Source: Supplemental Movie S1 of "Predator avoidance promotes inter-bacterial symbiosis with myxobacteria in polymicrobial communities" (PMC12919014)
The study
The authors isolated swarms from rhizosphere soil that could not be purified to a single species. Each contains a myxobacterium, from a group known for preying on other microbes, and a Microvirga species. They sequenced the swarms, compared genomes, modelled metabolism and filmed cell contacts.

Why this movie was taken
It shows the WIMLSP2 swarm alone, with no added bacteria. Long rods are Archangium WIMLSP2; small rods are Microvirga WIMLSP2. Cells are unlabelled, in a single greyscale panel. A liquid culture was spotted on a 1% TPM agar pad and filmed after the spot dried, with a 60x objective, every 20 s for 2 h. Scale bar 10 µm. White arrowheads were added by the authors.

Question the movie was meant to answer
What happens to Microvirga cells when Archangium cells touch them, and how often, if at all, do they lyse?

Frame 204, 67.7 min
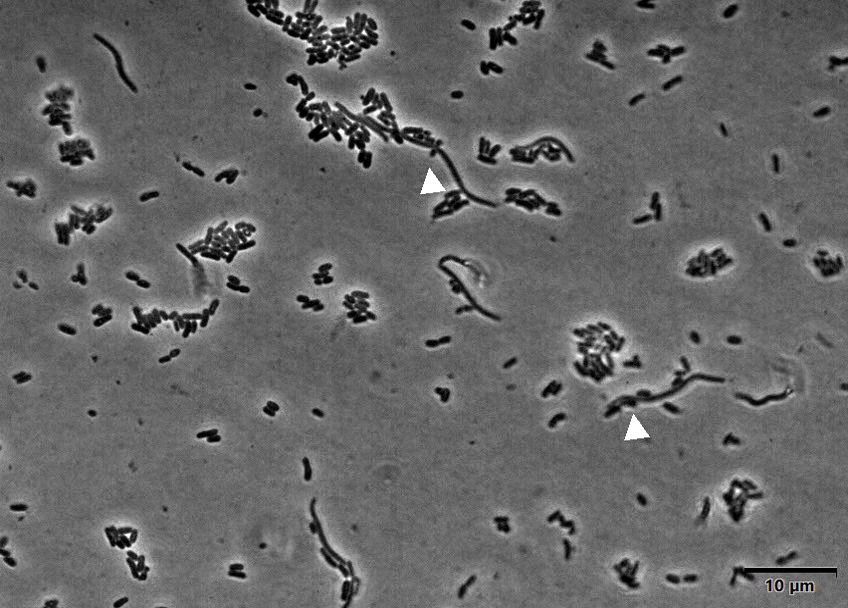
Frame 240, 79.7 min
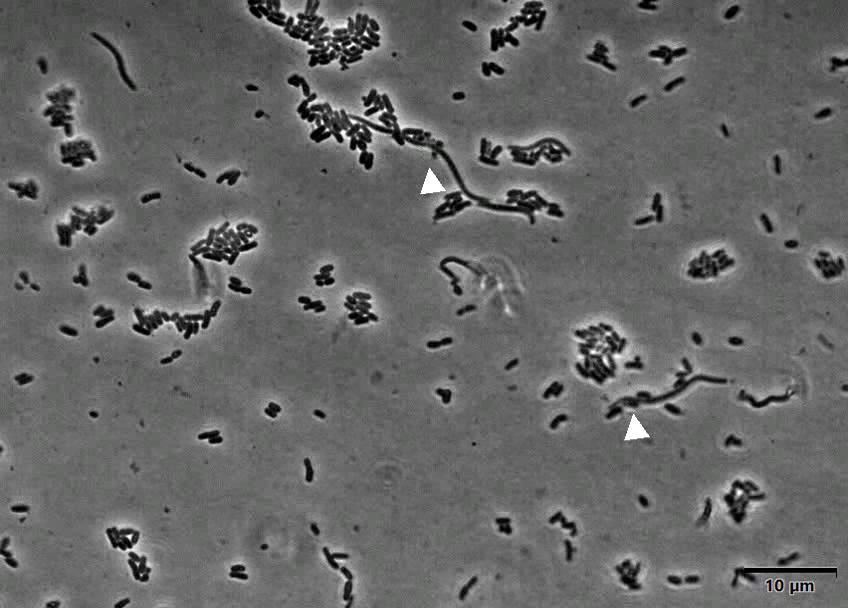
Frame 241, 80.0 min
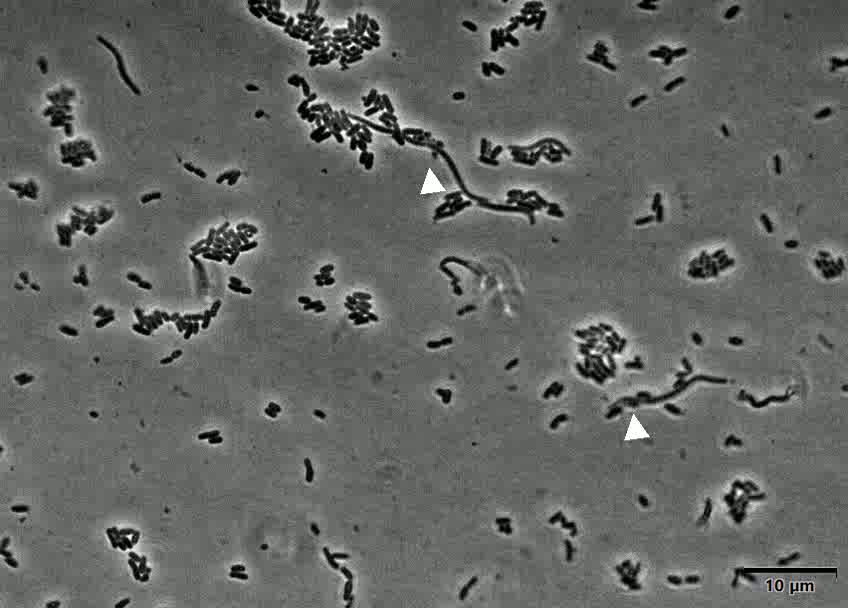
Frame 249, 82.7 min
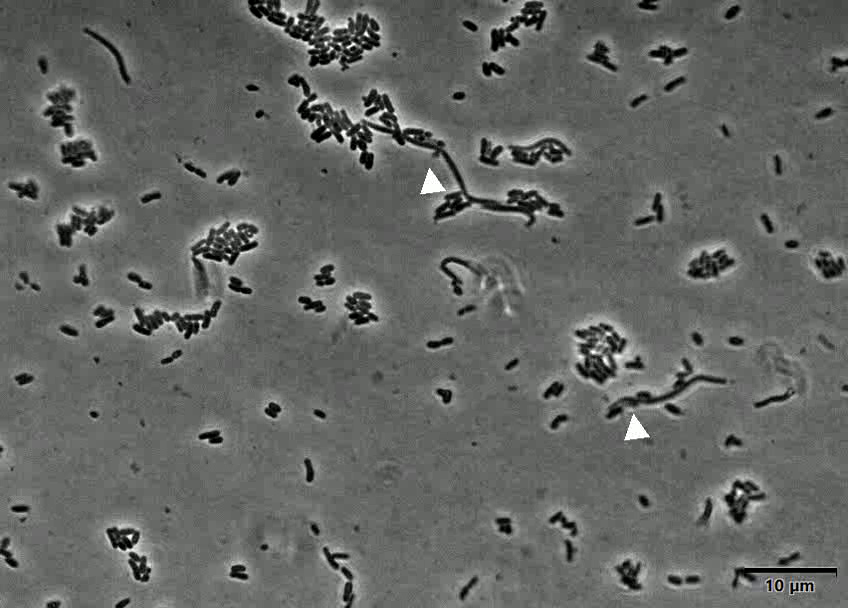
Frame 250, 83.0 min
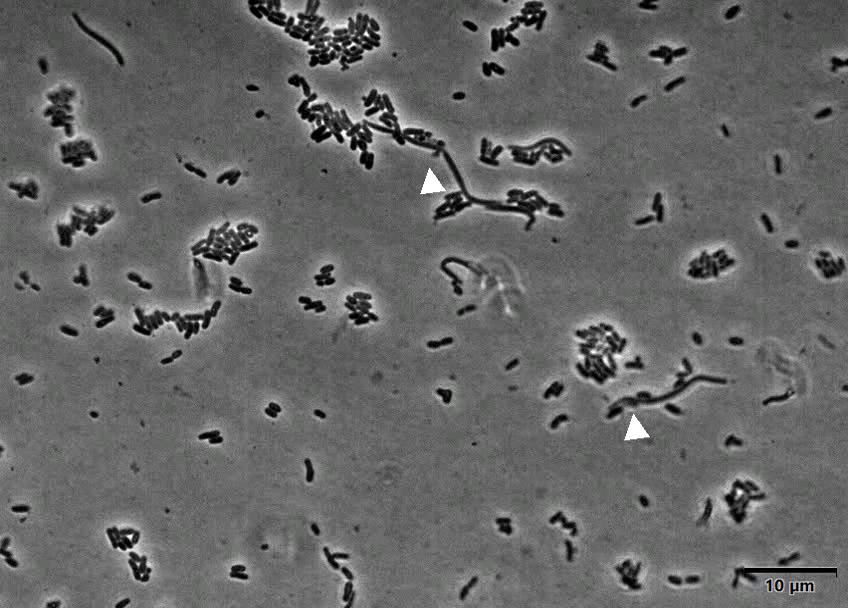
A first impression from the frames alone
A Microvirga rod collapses into a lasting bead and stub after more than an hour of contact. Seen: the rod crosses the Archangium from the first frame and is dark until about 64 min. It then narrows where the two cells cross, and by 68 min it is a dark bead and a stub. Adjacent rods keep sharp outlines, so focus does not explain it. Known: Myxococcus xanthus kills susceptible prey by contact, usually within minutes, and prey often round up as the wall is cut. Inference: a local attack finally broke the wall at the crossing point. The delay of an hour or more suggests a partner that is mostly tolerated or resistant. This is the most direct evidence on the movie's question.

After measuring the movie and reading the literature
A bacterium breaks down after an hour's contact
One small Microvirga rod lying across its predatory partner stayed intact for about 64 minutes, then half of it faded to a ghost while the other half became a lasting dark bead, in an event the authors marked as lysis although it falls far outside the 10-minute limit they used to count kills.

Archangium kills other bacteria by touch, yet this swarm keeps a small companion, Microvirga, alive beside it. Did one companion rod really break down after an hour of contact?

What could not be tested comes first. There is no movie of Microvirga alone, no death stain and no killing mutant, so cause and mechanism are untested. The crossing point is hidden by the strand, so where the wall failed is unknown.

The collapse itself is seen. One rod lies across an Archangium strand from the first frame. Its lower lobe stayed dark until about 64 min, then narrowed from 7 to 5 pixels and lost more than half its on-axis peak darkness by 73-75 min. The upper part rounded into a bead by 68 min. Bead and ghost remained after the strand left. None of 40 isolated dark objects lost over 15% of peak darkness.

Several results cut against a simple reading. The bead is as dark as intact cells (89.0 against 91.6), and the lobe's signal partly recovers, so the bead may be a surviving daughter cell. A neighbouring body also faded at 73-79 min, contrary to the first reader. Nine of the 40 controls came near a long or clustered object and none was lost. Some E. coli in Movie S2 also go only at 20-36 min of filming.

The source paper marks this rod as lysed by Archangium. It does not give the delay. Its Methods count a kill only if lysis follows first contact within ten minutes, and Figure 6 shows ten-minute stills and rates. This rod survived at least 64 min of contact. The other arrowed rod was held from about 59 min and faded at 79-80 min, while another rod on the same strand stayed dark. So 0 of 2 arrowed rods meets the rule by visible contact; whether the authors counted them is unknown. The stated rates also disagree: 23 of 1,299 is 1.8%, not 2.5% or 0.7%.

The nearest outside work, on Myxococcus and E. coli, describes contact killing in minutes. What is left as new is the timing in two rods. A late, fast attack would look the same as slow damage.

Verdict: the collapse is real and probably contact-associated lysis. The event is in the source paper; the delay is not. Next, time every contact to lysis without a cut-off, beside Microvirga alone.

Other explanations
1. Two end-to-end daughter cells, one lysed and one surviving as the bead (about 40%, compatible with the main reading): for, bead darkness 89.0 against 91.6 for controls and the two ends differ from frame 1; against, the bead rounds up only as the lower lobe fails. 2. Death unrelated to contact (about 15-20%): for, no Microvirga-alone movie; against, 0 of 31 controls that never came near a long or clustered object were lost. 3. A late, fast attack and not slow damage over the hour (about 40%): for, a second Archangium was moving in the chain and had come close at 0-48 min, and in the second arrowed rod the drop itself takes about 1 min after 20 min of calm; against, the last close visit ended about 16 min before onset and the next came 5 min after it. 4. Displacement, defocus or hiding (under 5%): against, the remnant stays in place and is visible after the strand leaves.

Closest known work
Nearest: PMC12919014 (opened; source) and PMC13293253 (opened in passages; published version): same movies, rare Microvirga lysis by Archangium, rates within ten minutes only. PMC8460266 (opened in passages): M. xanthus pauses on and lyses E. coli by contact, about 26% of contacts, with local wall loss at the contact; one example loses GFP after 5 min; time to lysis was measured from cluster formation, but I did not see its value. Same kind of event, different pair, faster. PMC12075869 (opened in passages): death of prey within minutes, Kil pilus. PMC10849154 (opened in passages): review of contact and short-range killing. PMC8360965 (not opened; search listing): Pseudomonas avoiding a Cystobacter predator. Left as new: only the timing, at least 64 and at least 20 min of contact in two arrowed rods, and its mismatch with the ten-minute rule.

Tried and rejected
Focus, drift, repeats and displacement rejected. Area-summed darkness of isolated rods drifted upward and flagged three objects that were clutter, blur or a rod that moved off, so peak darkness was used. An added search for lost dark sites and a same-statistic bead test were run at review; the bead test went against a dead bead. Whether the break starts at the crossing could not be resolved. Comparison of delays between pairs failed: in S3 contact precedes frame 1 (fade from about 3-5 min of filming); in S2 one E. coli is gone by about 10 min but others at the second arrow go at about 20-36 min, which counts against slowness being special to Microvirga. No contact-hours rate was computed.

